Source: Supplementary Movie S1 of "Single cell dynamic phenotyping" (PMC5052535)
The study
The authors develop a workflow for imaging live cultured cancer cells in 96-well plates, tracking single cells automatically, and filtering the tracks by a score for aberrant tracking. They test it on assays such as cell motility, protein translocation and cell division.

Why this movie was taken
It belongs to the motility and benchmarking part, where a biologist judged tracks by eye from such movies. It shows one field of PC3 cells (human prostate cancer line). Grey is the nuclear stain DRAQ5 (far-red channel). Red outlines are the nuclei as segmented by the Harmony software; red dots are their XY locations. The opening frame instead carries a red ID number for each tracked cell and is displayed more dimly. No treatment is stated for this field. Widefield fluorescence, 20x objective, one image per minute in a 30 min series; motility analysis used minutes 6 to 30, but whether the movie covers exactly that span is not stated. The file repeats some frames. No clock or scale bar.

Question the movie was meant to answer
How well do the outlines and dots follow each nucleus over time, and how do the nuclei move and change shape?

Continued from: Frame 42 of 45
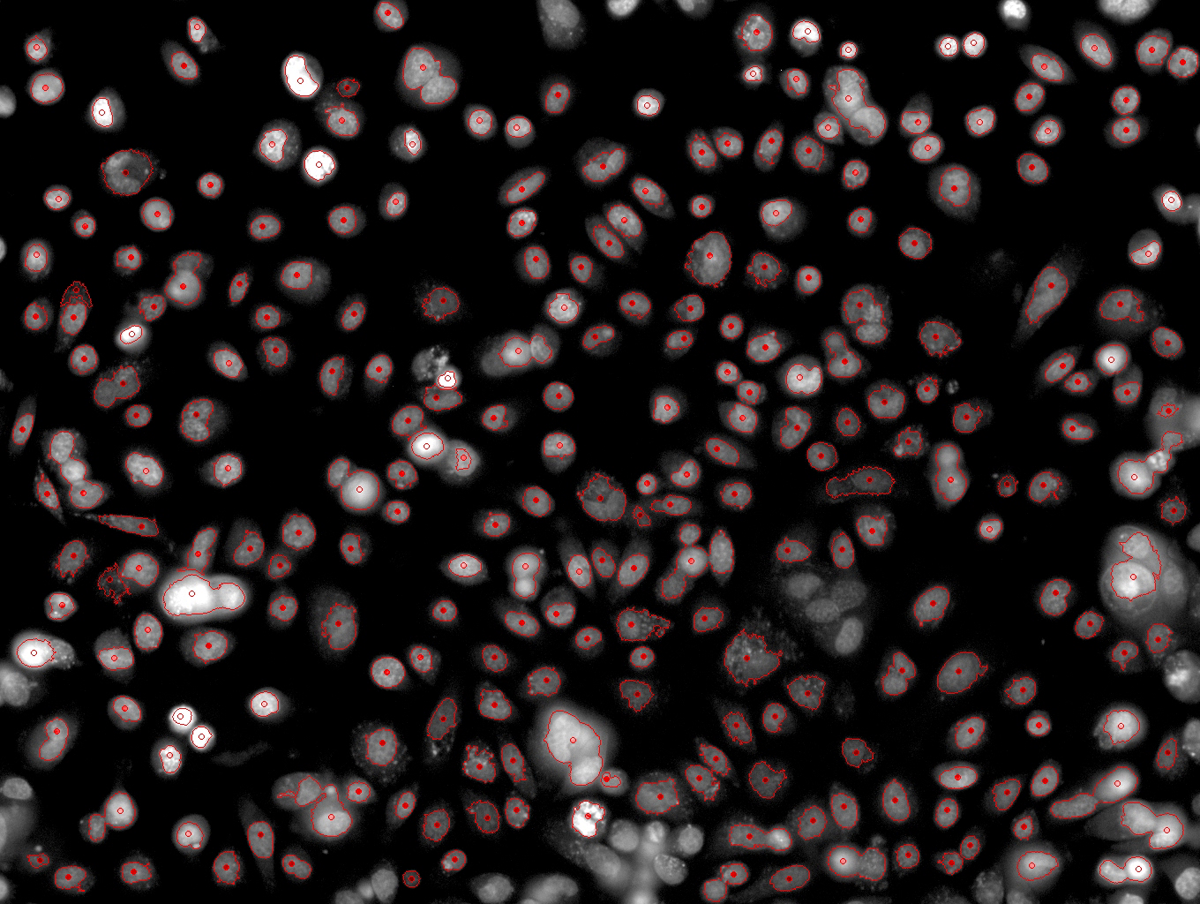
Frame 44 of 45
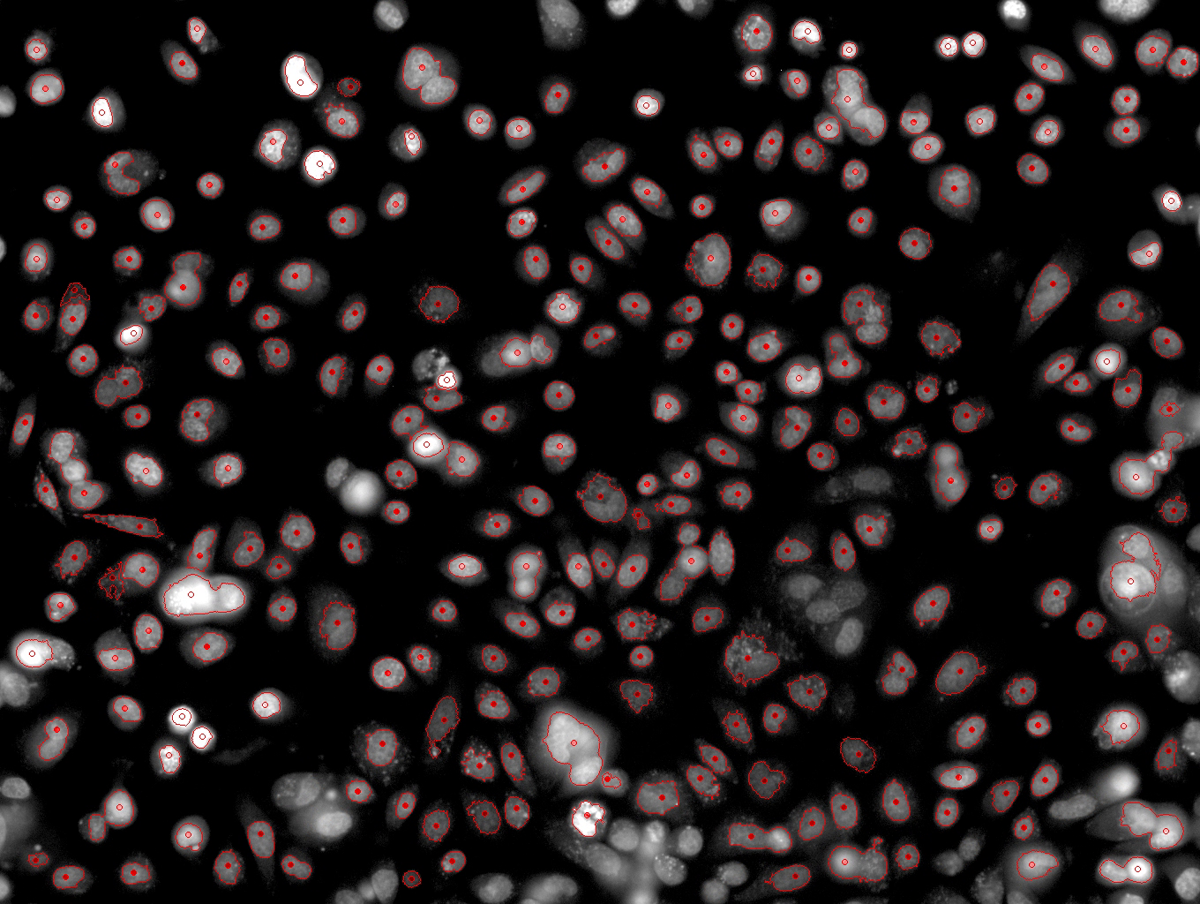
The cells barely move over this short interval, about one minute of imaging, as expected for slow, independent crawling. Near the right edge, a bright round nucleus shifts a few pixels left while its surroundings hold still, so stage drift cannot explain it. The large spindle cell at the upper right does not pause: its nucleus edges a little further along its long axis. The compact bright nuclei at lower left neither separate further nor fragment, so arrest or slow death remains as plausible as mitosis.

Most change lies in detection. The blurred round cell and its small companion, the overlapping pair at lower left and the long dim cell right of centre all lose outlines while their nuclei persist, so none has died or left. The cell beside the bright round nucleus has its outline spread from the nucleus onto its dimmer body. The round granular cell 39 in the upper left shows the reverse: its outline retreats to a crescent-shaped nucleus pressed to one side, probably by a vacuole or an engulfed body, and its dot jumps by about a third of a nuclear diameter though the cell stays put. Isolated oval nuclei remain the reliable motility readout.

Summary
PC3 cells crawl by protruding, adhering and pulling in the rear, machinery known from other work and unlabelled here. DRAQ5 shows mainly the nucleus carried along, plus a faint cell body. With repeats removed, frames 2 to 44 hold 26 images, about 25 min at one per minute; the ID frame shows the same minute as frame 4, so frame 2 is the earliest. Crawling was fastest at the start and then slowed: beyond the shared drift, a typical nucleus moved about an eighth of its diameter in the first four minutes (frames 2 to 9) and little more than half that by frames 35 to 42. The drift faded too. Over the whole movie the median nucleus travelled about 0.4 diameters, the fastest two or slightly more. The best movers kept nearly straight paths, yet directions were unrelated between cells. The large dim nucleus right of the left-hand bright mass moved leftward, the spindle cell at the upper right advanced steadily along its axis, and the tailed upper-left cell had drawn in most of its rear by frame 35, probably through actomyosin contraction. I saw no division. One small right-edge body with clumped DNA looks apoptotic throughout; the compact bright pair persisted, its dimmer member becoming as bright as the other.

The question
The movie answers it partly. Outlines and dots follow isolated oval nuclei well, through movement and rounding alike (frames 9, 22, 35, 44). They fail where cells overlap, blur or carry granular signal: the dim cluster right of centre, which may be one multinucleated cell, is missed in 9, outlined in 22 and 35, and lost in 44, while its nuclei remain. Fused neighbours and outlined puncta displace dots without migration. Nuclei move slowly and independently, and many stretched ones shorten or round. Because ID numbers appear only in the opening frame, the movie tests detection better than identity. Without a scale bar, speeds can be given only in nuclear diameters.

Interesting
Nuclei become modestly rounder: the median length-to-width ratio of 220 tracked nuclei falls from 1.36 to 1.29. Most stretched nuclei shorten, though some others lengthen. Crawling slows over the same period. Ordinary rear retraction could explain single cells, but the joint change suggests a shared cause, perhaps recovery from handling, cooling, light or DRAQ5. I am confident of the changes, unsure of the cause. Dye-free phase-contrast controls with varied exposure and temperature would test it.

Nuclei along the whole upper quarter of the field brighten by about a third, against about 5% elsewhere, and nucleus 210 at lower left roughly doubles its integrated signal with little change in area. Background falls in all parts of the field, and nuclei do not blur. Uneven dye entry fits better than compaction or focus (moderate confidence). Fixed-display Z-stacks, a dead-cell dye and a histone reporter would separate these.

The ringed body at the right edge stays within its host from frames 2 to 44, probably a cell-in-cell structure (moderate confidence), though overlapping cells or a vacuole remain possible. Cell 39's crescent nucleus may be another: in entosis the outer nucleus is a crescent and the inner cell lies in a large vacuole (PMC10907354). Confocal membrane labelling would show enclosure, and lysosomal and caspase reporters over several hours would show whether an inner cell survives.

